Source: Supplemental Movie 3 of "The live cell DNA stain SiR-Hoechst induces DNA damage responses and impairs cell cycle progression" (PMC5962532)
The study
The authors grow human cell lines with the far-red DNA dye SiR-Hoechst (also called SiR-DNA), film them for many hours, and test whether the dye affects the cells being observed.

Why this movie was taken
It is one of a dose series (DMSO, 1, 0.5 and 0.25 µM dye). Asynchronous, non-transformed hTert-RPE1 cells were given 0.5 µM SiR-Hoechst 2 h before filming and kept in it. They express Cyclin B1-EYFP from its endogenous locus; Cyclin B1 is a cell cycle protein whose amount and location change through the cycle. Judging by the staining, green is Cyclin B1-EYFP and red is SiR-Hoechst (DNA). Single panel, confocal, 20x air objective, about 8 min between frames. Imaging sessions lasted 18-19 h; the 93 frames would cover about 12 h, so this may be an excerpt, and no clock is printed. Scale bar 50 µm.

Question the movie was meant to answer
With this dose of dye, where is Cyclin B1 in each cell over time, how does its level change, and what does the cell do?

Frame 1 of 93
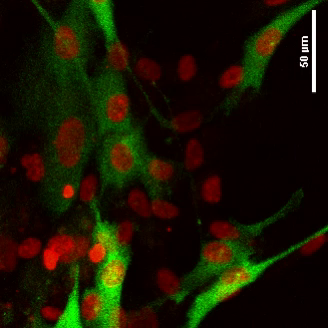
These RPE1 cells divide normally, and each one's cycle position can be read from Cyclin B1. In other work, APC/C-Cdh1 keeps Cyclin B1 low in G1. It accumulates through S and G2 with its partner CDK1, stays mainly cytoplasmic because nuclear export outpaces import, floods the nucleus in prophase, and is destroyed from metaphase through APC/C-Cdc20. SiR-Hoechst sits in the DNA minor groove, so it reports nuclei and chromosome condensation but might also disturb the DNA. In p53-competent cells such as RPE1, G2 damage can send Cyclin B1 into the nucleus and then destroy it without mitosis. The test is therefore whether cells that lose Cyclin B1 have first condensed and separated their chromosomes.

After about 2 h in dye, the population is mixed, as expected without synchronization. Many nuclei lie in cells with almost no Cyclin B1, probably G1 or early S. Others have moderate levels, and a few elongated cells are very bright, probably late G2. Cyclin B1 is mostly cytoplasmic, although the nuclear signal in some bright cells could be real or come from cytoplasm above and below. No cell shows a clear metaphase plate or separating chromosomes. The small, intensely stained DNA bodies are probably dying cells, though one frame cannot exclude mitotic chromatin.

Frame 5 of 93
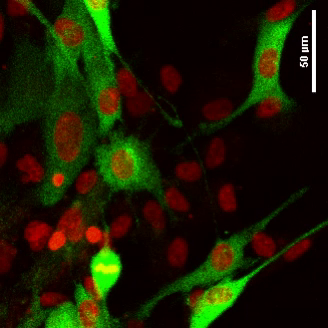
The bright, late-G2 cell beside the compact DNA bodies has entered mitosis, so at this dose Cyclin B1 entering the nucleus can lead to real division rather than to G2 withdrawal. Cyclin B1 floods its nucleus within about one frame interval, as expected when active CDK1-Cyclin B1 drives its own import in prophase. About 8 min later the nuclear outline is gone, the chromosomes form a curved prometaphase mass and the cell is rounding up. After another 8 min they lie in a straight metaphase plate. Cyclin B1 remains very high, so APC/C-Cdc20 has probably not yet destroyed much of it; the checkpoint may still be holding it back, though saturation could hide an early fall.

Other cells, including the broad cell in the centre, gain cytoplasmic Cyclin B1 around a relatively clear nucleus, consistent with progress through G2. The compact DNA bodies stay condensed without aligning or separating, which favours dying cells over mitotic ones.

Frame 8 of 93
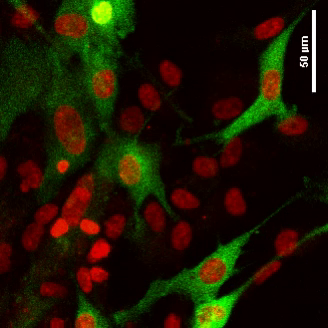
The cell at metaphase has completed the exit from mitosis that distinguishes division from G2 withdrawal: it lost Cyclin B1 while separating its chromosomes. In a single interval of about 8 min, very high Cyclin B1 falls to a faint residue as two chromatid sets begin to part. They are well separated 8 min later, and the daughters now hold rounder, still compact nuclei without detectable Cyclin B1. This fits APC/C-Cdc20 destroying Cyclin B1 and securin once the checkpoint is satisfied; falling CDK1 activity then allows decondensation. A Cyclin B1-rich cell at the lower edge also lost its signal and shows a condensed chromatin bar, probably a second division partly out of view.

The bright upper cell retracts its long process as Cyclin B1 concentrates in its rounded nucleus, probably prophase, though chromosome condensation must confirm it.

The two compact DNA bodies resemble these new daughters in size, but they have stayed just as dense since the first frame, nearly an hour ago, whereas the daughters already change shape within 16 min. Dying cells therefore remain the better reading.

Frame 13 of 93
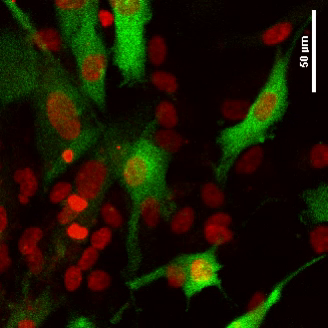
The upper cell has now confirmed that its nuclear Cyclin B1 marked prophase: it passes through mitosis quickly, with no sign of a prolonged spindle checkpoint arrest. Within about 8 min of the nuclear signal, it rounds up and aligns its chromosomes as a plate, still full of Cyclin B1. It holds that plate for another frame, then a condensed chromatin bar remains almost without Cyclin B1. This fits anaphase after APC/C-Cdc20 activation, although only one chromatid set is clearly in view. That set becomes a compact nucleus; the bright cell now beside it is a neighbour.

The lower cell is following. Its nuclear Cyclin B1 rises gradually, then sharply in the latest interval, as the cell shortens and loses its long process. CDK1-Cyclin B1 import is probably outpacing export at prophase onset, but chromosome alignment has yet to confirm this.

The two compact DNA bodies drift together, touch and part again, staying intensely stained while the new daughters beside them become rounder and dimmer. Newly divided nuclei do not keep that density for over 90 min, so they are probably dying cells.

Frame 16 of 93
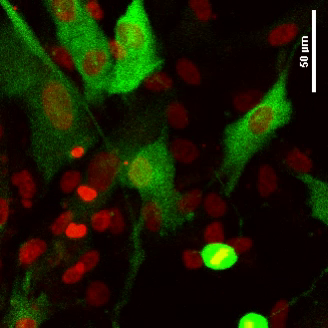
The lower cell confirms that its nuclear Cyclin B1 marked prophase, and it goes from there to an aligned plate in about 24 min. Cyclin B1 first floods the still-round nucleus. About 8 min later the nuclear outline is gone, the chromosomes form an irregular prometaphase mass, and the cell has pulled in its processes. It now holds a compact metaphase plate in a rounded body. Cyclin B1 stays very high, so destruction has probably not begun, although rounding concentrates the protein and makes it look brighter. A second cell, at the lower edge, also rounds around condensed chromatin, so it has probably entered mitosis too.

The central cell behaves differently: its nuclear Cyclin B1 now nearly matches the cytoplasm, yet it stays spread and shows no clear condensation. This could be a slow approach to prophase, early G2 withdrawal, or overlying cytoplasm; the coming frames must decide.

The compact chromatin pair still has not decondensed, which again favours dying cells over new daughters.

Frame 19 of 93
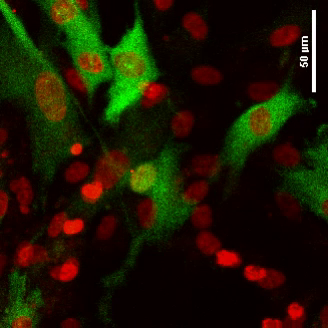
Both mitotic cells on the lower side divide, so rapid Cyclin B1 loss again goes with chromosome segregation. The cell at metaphase loses nearly all its Cyclin B1 and shows two parallel chromatid sets within about 8 min, as expected when APC/C-Cdc20 destroys Cyclin B1 and securin together. Its sister nuclei then move apart and stay compact. The cell at the lower edge still holds Cyclin B1 at that point, loses it one interval later, and now has two chromatin bodies.

The central cell diverges further: its nuclear Cyclin B1 now exceeds the cytoplasmic signal, which makes overlying cytoplasm an unlikely explanation. It neither rounds nor visibly condenses its chromosomes over about 24 min, whereas the dividing cells broke down their nuclei soon after Cyclin B1 flooded in. G2 withdrawal, perhaps through p53-p21, is now more plausible than a slow prophase, but only Cyclin B1 loss without mitosis would establish it.

In the bright upper group, a Cyclin B1-low neighbour looks positive only where the bright cell overlaps its nucleus.

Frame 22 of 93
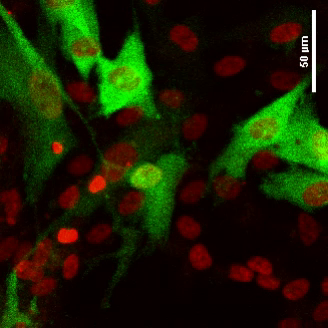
The newly divided daughters are returning to interphase, which completes their normal mitotic exit in the dye: over about 24 min their compact, intensely stained nuclei become larger, dimmer ovals without detectable Cyclin B1. With CDK1-Cyclin B1 gone, phosphatases can reverse mitotic phosphorylation, allowing chromatin to decondense and nuclei to grow, while APC/C-Cdh1 probably keeps Cyclin B1 low. The compact chromatin pair on the left stays as intense as before, so this comparison strengthens the case that it is dying.

The central cell still does not follow the dividing cells. Its nucleus holds more Cyclin B1 than its cytoplasm and remains smooth and oval, about 48 min after the two signals came close to matching. It narrows somewhat but neither rounds nor visibly condenses chromosomes. Sustained nuclear retention favours G2 withdrawal, yet Cyclin B1 has not disappeared, so a delayed mitotic entry remains possible.

At the right margin, Cyclin B1-rich cells move into view; one has strong nuclear signal, a candidate for prophase or for the same retention.

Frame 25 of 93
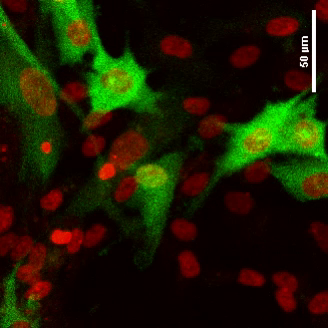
The central cell keeps Cyclin B1 in an intact nucleus without entering mitosis, which makes G2 withdrawal more likely. About 72 min after its nuclear and cytoplasmic signals came close to matching, its nucleus is still smooth and oval, with no visible chromosome condensation, and the cell body is drawn out rather than rounded. The dividing cells completed prophase to anaphase in less time. If p21 is restraining CDK1, Cyclin B1 could be held in the nucleus without the active complex that drives condensation and envelope breakdown. Its nuclear signal looks slightly weaker in the latest frame, but one frame does not establish that destruction has begun.

The candidate at the right margin now looks less like prophase: with more of the cell in view, it remains spread around an intact nucleus, and Cyclin B1 is mainly cytoplasmic. Its bright neighbour and the upper bright cell show the same pattern, so all three are probably still in G2, with export outpacing import. No cell clearly enters or leaves mitosis here.

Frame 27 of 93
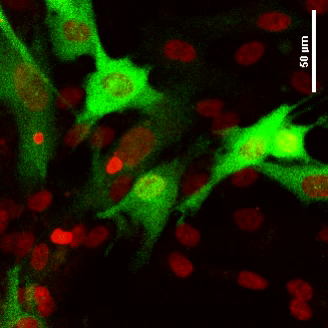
The bright cell at the right margin is now probably entering mitosis, so the last note moved it back to G2 too soon. Cyclin B1 goes from mainly cytoplasmic to at least matching the cytoplasm in its nucleus within about 8 min, then floods the nucleus by the next frame. Meanwhile, the cell contracts into a compact body with thin processes still attached, as in the earlier dividing cells. CDK1-Cyclin B1 activity is probably driving both import and rounding, but the DNA does not yet show clear chromosomes. Its touching neighbour and the upper bright cell still exclude much of their Cyclin B1 from the nucleus, so each cell is making this switch independently.

The central cell behaves in the opposite way: it retains nuclear Cyclin B1 around smooth, uncondensed DNA after about 88 min, and extends a new process instead of rounding. The weakening suspected earlier is not sustained, so G2 withdrawal remains likely, but without demonstrated Cyclin B1 destruction.

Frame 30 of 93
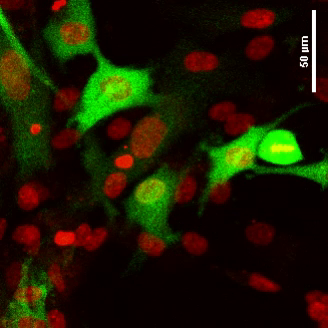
The bright cell at the right margin confirms that its nuclear Cyclin B1 marked prophase, reaching a straight metaphase plate in about 24 min, much like the earlier lower cell. Its flooded nucleus first becomes uneven; about 8 min later its chromosomes form a ragged, partly aligned mass in a rounded body, and another 8 min later they are tightly aligned. At this dose the dye still allows condensation, spindle attachment and congression at a normal-looking pace. Cyclin B1 remains very high throughout the cell, so the checkpoint has probably not yet released APC/C-Cdc20. Its touching neighbour keeps an intact nucleus and mostly cytoplasmic Cyclin B1, still consistent with G2.

A cell at the upper edge is probably leaving mitosis. Its very high Cyclin B1, seen only at its lower rim, vanishes between two frames, and a condensed chromatin bar without Cyclin B1 appears there 8 min later.

The central cell loses its side process and shortens, so the process growth noted last time did not persist. It stays angular and its nucleus smooth and Cyclin B1-rich after about 112 min. Nuclear retention without mitosis therefore continues, with destruction still undemonstrated.

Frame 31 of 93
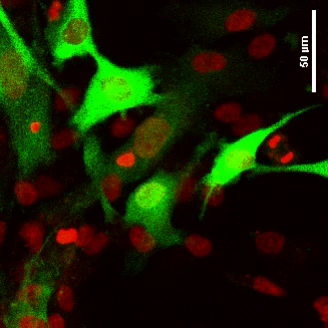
The bright cell at the right margin completes the Cyclin B1 destruction and chromosome segregation that separate true division from G2 withdrawal. In one interval of about 8 min, its Cyclin B1 falls from very high to a faint residue, and the metaphase plate becomes two parallel chromatid sets roughly 12 µm apart. The checkpoint has evidently released APC/C-Cdc20; securin destruction would free separase to cut cohesin as CDK1 activity falls. From nuclear flooding to anaphase took about 32 min, so this cell shows no sign of a prolonged arrest. The division axis has also tilted relative to the plate, probably as cortical forces turned the spindle.

Most other Cyclin B1-positive cells brighten together while their DNA dims, more likely a focus or detection shift than synchronized synthesis. The stronger nuclear signal in the touching neighbour therefore does not yet establish prophase. The central cell still retains nuclear Cyclin B1 around smooth, uncondensed DNA after about 2 h, again without destruction or mitosis.

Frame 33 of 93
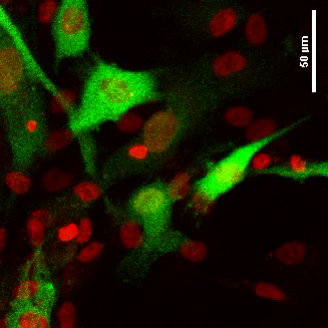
The two daughters of the right-hand division are leaving mitosis. Their chromatin masses move from about 12 to 23 µm apart over 16 min, after most Cyclin B1 has gone. One mass has become a small round nucleus while the other is still irregular. The first separation is probably spindle-driven, the later part by daughters respreading and crawling apart. With CDK1 inactivated, phosphatases can allow envelopes to re-form and chromatin to loosen.

The touching neighbour keeps very high Cyclin B1. Part of its nucleus looked clearer 8 min earlier, but Cyclin B1 now fills most of it and the cell has drawn in its lower processes. It may be nearing prophase, although its nucleus is intact and a long process remains.

The central cell's nuclear Cyclin B1 looks weaker, but the upper bright cell dims too, so this probably reverses the earlier shared brightening and does not show destruction. Its nucleus stays smooth and Cyclin B1-rich after about 136 min, and the cell remains spread, again favouring G2 withdrawal.

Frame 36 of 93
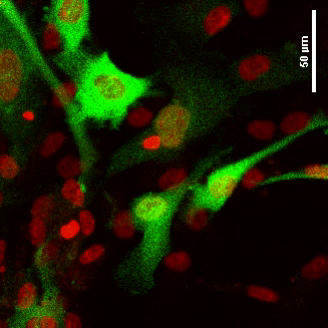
The right-hand neighbour that seemed close to prophase does not enter mitosis. Cyclin B1 still fills its nucleus when the cell is contracted, but once it respreads the nucleus is dimmer than the cytoplasm. Prophase import normally runs quickly into envelope breakdown, so my last note read this cell too early; thick cytoplasm over the nucleus probably contributed.

The upper bright cell is probably still in late G2: its cytoplasmic Cyclin B1 rises while its nucleus stays intact and lower in signal. Part of that rise may be concentration, because it draws in its lower corner.

The central cell retains nuclear Cyclin B1 after about 160 min, still with an oval nucleus, and it lengthens and sends out a new process instead of rounding. Its signal recovers, so destruction has not begun. The large-nucleus cell beside the compact DNA body also holds more Cyclin B1 in its nucleus than its cytoplasm without condensing, a second candidate for G2 withdrawal.

One right-hand daughter nucleus is now larger and dimmer, consistent with decondensation.

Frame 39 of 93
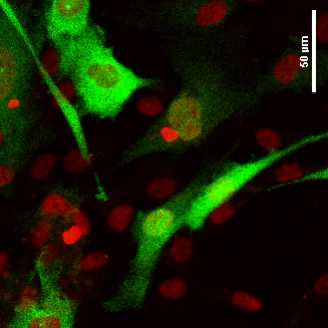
No cell enters or leaves mitosis over these 24 min, but the right-hand neighbour regains nuclear Cyclin B1, which now at least matches its cytoplasm. It stays elongated, with a long process and no visible chromosome condensation. Because its earlier nuclear signal reversed, overlying cytoplasm remains possible, and only rounding or condensation would establish prophase.

The central cell keeps nuclear Cyclin B1 after about 184 min, still spread around a smooth nucleus, as expected for G2 withdrawal before destruction. The large-nucleus cell shows the same retention. Its compact DNA body travels about 10 µm with the nucleus. The body is about 8-9 µm across and stains roughly twice as densely as that nucleus, just like the isolated compact body left behind, so it is probably dead-cell chromatin engulfed by or stuck to the cell. A micronucleus, which would suggest earlier chromosome damage, is less likely but not excluded.

The upper bright cell still excludes Cyclin B1 from its nucleus, so it remains in G2. At the left, a Cyclin B1-positive process narrows, brightens and pulls back from its tip, leaving a fragment behind. Contraction probably concentrates existing protein, so this need not mean new synthesis.

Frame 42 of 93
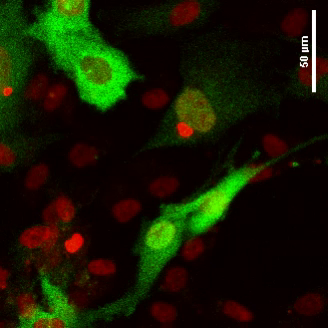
No cell divides in view, but the G2-like cells diverge further. The central cell still concentrates Cyclin B1 in a smooth oval nucleus after about 208 min, and it thins and lengthens its lower process toward a neighbour instead of rounding. Its nuclear signal shows no sustained fall, so withdrawal remains likely without destruction. The large-nucleus cell does the same, with its compact DNA body still travelling alongside.

The right-hand neighbour draws its long process into a shorter body. Its nuclear Cyclin B1 has stayed level with or slightly above its cytoplasm for about 40 min, without rounding or chromosome condensation. Dividing cells reached anaphase within about 30 min of nuclear flooding, so this is not ordinary prophase; nuclear retention or thick cytoplasm over the nucleus could produce it. The upper bright cell still excludes Cyclin B1 from its nucleus.

The left-hand process, over 100 µm long, disappears within about 8 min, probably by elastic recoil after its tip detached. At the right margin, another process shortens into a bright end and leaves the view, leaving a fragment. Either retraction could accompany mitotic rounding or ordinary migration; neither shows Cyclin B1 destruction.

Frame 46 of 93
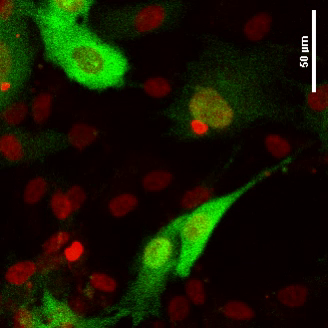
The right-hand neighbour is migrating in G2, not entering mitosis. Its nucleus moves about 17 µm toward the central cell in 32 min, its body advances in the same direction, and its long trailing process lets go between two frames and pulls in. Its nuclear Cyclin B1 exceeds or matches the cytoplasm while the body is compact, then falls back to about the cytoplasmic level as the cell flattens. A change that follows shape points to overlying cytoplasm. Even so, nearly an hour of nuclear excess without condensation could also be a brief spell of the retention that the central cell shows.

The central cell keeps Cyclin B1 above its cytoplasm in a smooth nucleus as its lower end fans out, now after about 240 min. G2 withdrawal remains the best reading, still without destruction.

The large-nucleus cell also retains nuclear Cyclin B1 while pulling in its tapered side, and its compact DNA body moves with the nucleus again. The upper bright cell smooths its edges but still excludes Cyclin B1 from its nucleus. No cell visibly divides.

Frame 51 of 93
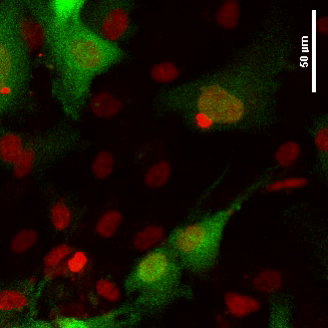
No cell enters mitosis over these 40 min, but two G2-like cells begin to lose Cyclin B1 without it. In the latest 24 min the right-hand neighbour's total signal falls by almost half while its spread area hardly changes, and the upper bright cell's falls by about a third as it extends a ragged process downward. Spreading dilutes protein without removing it, so thinning alone does not explain these falls; slow destruction is likelier, unless part of each cell has left the focal plane. Loss of detection is unlikely, because the cell at the upper edge stays very bright and the left-edge cell brightens slightly. Both nuclei stay intact and uncondensed, and in the neighbour the nuclear and cytoplasmic signals fall together. The loss is far slower than the one-frame collapse at anaphase.

The central cell fans out against its neighbour and still holds Cyclin B1 above its cytoplasm in a smooth nucleus after about 280 min. Its latest dimming is small, so destruction remains undemonstrated. The large-nucleus cell also retains its nuclear signal.

The thin DNA bar entering from the right lacks Cyclin B1 and, at about 24 µm, stays unsplit for over 20 min; it is probably a squeezed or edge-on nucleus, not a metaphase plate.

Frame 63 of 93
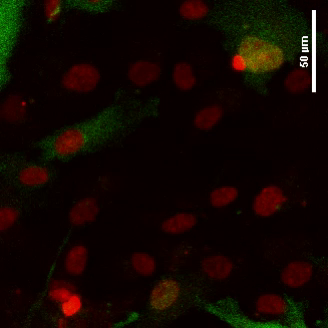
At least two G2 cells now destroy Cyclin B1 without dividing, the G2 withdrawal this movie was meant to test. The upper cell goes from bright to undetectable over about 80 min, and the right-hand neighbour loses most of its signal within about 30-50 min. Each keeps one intact, uncondensed nucleus, never rounds and produces no daughters. At anaphase the same loss took about 8 min. In both, the last residue is stronger in the nucleus than in the cytoplasm, as expected if some Cyclin B1 is held there.

The central cell is following: its cytoplasm is nearly empty and its smooth nucleus holds a fading residue. The large-nucleus cell still retains its nuclear Cyclin B1, and a left-hand cell gains it in the cytoplasm, so general detection loss cannot explain the falls. The very bright cell at the upper edge instead draws back onto spiky retraction fibres, and a compact nucleus without Cyclin B1 appears there; it may have divided just out of view.

In RPE1 cells with a Cyclin B1-eYFP reporter, p21 holds Cyclin B1 in the nucleus after DNA damage and APC/C-Cdh1 then destroys it, leading to senescence (PMC5418196). Dye-induced damage is the probable trigger here, but nothing in the frames reports it.

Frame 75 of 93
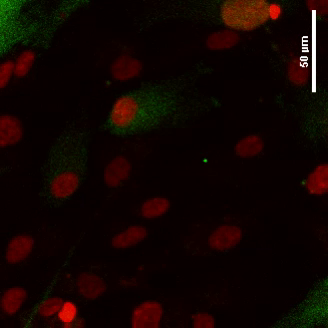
The central cell completes G2 withdrawal, the outcome its long nuclear retention pointed to. Its residual nuclear Cyclin B1 fades over about 30-50 min, roughly 7 h after nucleus and cytoplasm first matched. It keeps one smooth, uncondensed nucleus throughout, with no daughters. Probably p53-p21 first held inactive CDK1-Cyclin B1 in the nucleus and APC/C-Cdh1 then destroyed the cyclin, though neither step is visible here.

The large-nucleus cell may be next. Its cytoplasm nearly empties and its nuclear signal weakens in the latest frame, but it is partly out of view. Its compact DNA body travels around the nucleus to the opposite side without leaving it, further support for its being inside that cell.

The left-hand G2 cell migrates nearly 40 µm yet keeps Cyclin B1 mostly cytoplasmic, and a weaker cell below shows the same pattern, probably earlier in G2. Neither commits to division or withdrawal.

No mitosis is in view, but two narrow nuclei without Cyclin B1, each little more than half the usual area, come in side by side where the very bright upper-edge cell drew back. They are probably its daughters, so some cells may still divide this late.

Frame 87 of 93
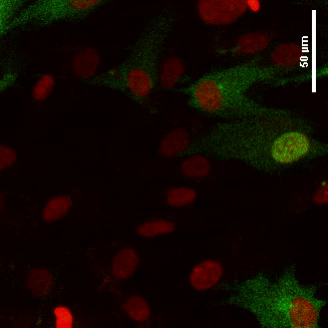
The large-nucleus cell now completes G2 withdrawal. Its nuclear Cyclin B1 fades to undetectable over about 60-90 min, roughly 6 h after retention was first noted, while its one intact nucleus keeps the compact DNA body attached and never divides. Neighbouring cells stay bright, so this is loss of the protein, probably through early APC/C-Cdh1 activation.

Another cell now comes into view on the right in the preceding state: Cyclin B1 is far stronger in its smooth, oval nucleus than in its cytoplasm, and stays so for about 30 min while the cell remains spread. Earlier dividing cells went from nuclear flooding to anaphase in that time, so withdrawal is likelier than prophase, though its destruction is still to be seen.

The migrating G2 cell travels about 50 µm and brightens, with Cyclin B1 still mainly cytoplasmic. A bright spot beside its nucleus is probably the centrosome, where Cyclin B1-CDK1 gathers in late G2 in other work. The cell at lower right also still looks like G2. No mitosis is visible.

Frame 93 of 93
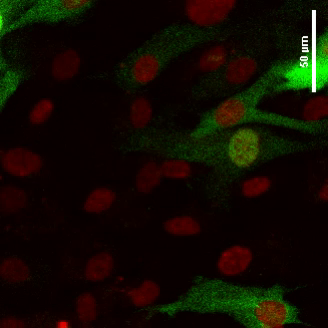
The newly seen cell on the right is probably withdrawing from G2: it has now held Cyclin B1 in its nucleus for about 80 min, more than twice the time dividing cells took from nuclear flooding to anaphase. It crawls nearly 30 µm with its body spread and its nucleus smooth and uncondensed. The signal only fluctuates, so destruction lies beyond the movie.

The migrating G2 cell turns and extends two long processes, and the lower-right cell stretches out; both keep Cyclin B1 mainly cytoplasmic. The centrosome-like spot does not stay distinct, so it is weak evidence for late G2. A very bright cell enters at the right margin, probably late G2, its fate unseen.

All divisions seen in the field came within the first 4 h or so, with one more probable just outside it near 8 h; at least four cells later lost Cyclin B1 without mitosis. Cells already near mitosis perhaps escaped, while those exposed longer before mitosis built up damage and engaged p53-p21. Neither damage nor p21 is visible. In about 8 h of the DMSO movie, cells that flood their nuclei round up and lose Cyclin B1 abruptly, and none is seen to fade in interphase, which supports a role for the dye or the light used to image it.

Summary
Cyclin B1 with CDK1 drives entry into mitosis, and destruction of Cyclin B1 permits exit. These RPE1 cells used that switch in two ways. During about the first 4 h, at least six cells, several only partly in view, passed through mitosis. The best-followed ones went from cytoplasmic Cyclin B1 to nuclear flooding, condensation, alignment and segregation, with flooding to anaphase in about 25-35 min. Cyclin B1 collapsed within about 8 min as the chromatids parted, as expected of APC/C-Cdc20, and daughter nuclei then decondensed.

After about 4 h no division was completed in view, although paired half-size nuclei entering at the upper edge suggest one just outside it near 8 h. From about 6.5 to 11.5 h, at least four cells lost Cyclin B1 over roughly 1 to 3 h, keeping one uncondensed nucleus and never rounding. Two of them had first held it in the nucleus for about 4.5-5.5 h. Other cells kept cytoplasmic Cyclin B1, so general loss of detection cannot explain this. The likely cause is p53-p21 action on CDK1-Cyclin B1 followed by early APC/C-Cdh1 activity, as in DNA-damaged RPE1 cells with a Cyclin B1-eYFP reporter (PMC5418196), but the movie shows neither.

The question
The movie clearly answers what Cyclin B1 does, and partly answers what the dye does. Low-Cyclin B1 cells are probably in G1 or early S; G2 cells hold it mainly in the cytoplasm (frame 1). In dividing cells it enters the nucleus, stays high to metaphase and disappears with segregation (frames 3-8, 13-19 and 26-31). In withdrawing cells it fades without mitosis, either mainly from the cytoplasm with a brief nuclear residue (about frames 48-61) or after long nuclear retention (frames 16-69 for the central cell, about 31-87 for the large-nucleus cell). One retaining cell is unresolved at frame 93.

The companion movies support a dose effect. In about 8 h of DMSO, cells flood, round up and lose Cyclin B1 abruptly, and none is seen to fade in interphase. At 0.25 µM at least eight divisions run to the end of its 8 h. At 1 µM divisions occur up to about 5 h, and one cell then loses long-held nuclear Cyclin B1 without mitosis. These are single fields, and the DMSO movie shows no DNA channel, so far-red imaging light may not be matched. Other work finds dose-, time- and light-dependent harm from this dye in RPE1 anaphase (PMC10509460), so dye plus light is a real alternative to dye alone.

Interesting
1. Withdrawal may have two routes. The central and large-nucleus cells retained nuclear Cyclin B1 for hours. The upper cell kept it cytoplasmic until it was already falling, and the right-hand neighbour showed at most about an hour of nuclear excess beforehand (frames 37-44). This could reflect damage severity or p21 timing. Confidence is moderate, because overlying cytoplasm could mislead. Confocal stacks with p21 and PCNA reporters, with p21 knockout, would test it.

2. Two cells with unusually large nuclei each have a compact DNA body nearby from the first frames. One body travels with its nucleus to the end, stains as densely as an isolated compact body and moves around the nucleus. Engulfed or adhering dead-cell chromatin is therefore likelier than a micronucleus, but its origin is a guess. Lamin, centromere and γH2AX staining, plus filming before dye addition, could separate these.

3. Divisions become rare after roughly 6 h in dye. Cells past a late-G2 commitment point may escape, while later ones accumulate damage in S or G2. The central cell already contained Cyclin B1 two hours into the dye and did not divide in view, so damage from a division in dye is an unlikely trigger for it. Confidence is low to moderate, given few cells and a drifting field. Adding dye to PCNA-staged cells, with DMSO under the same far-red light, would locate the sensitive phase.

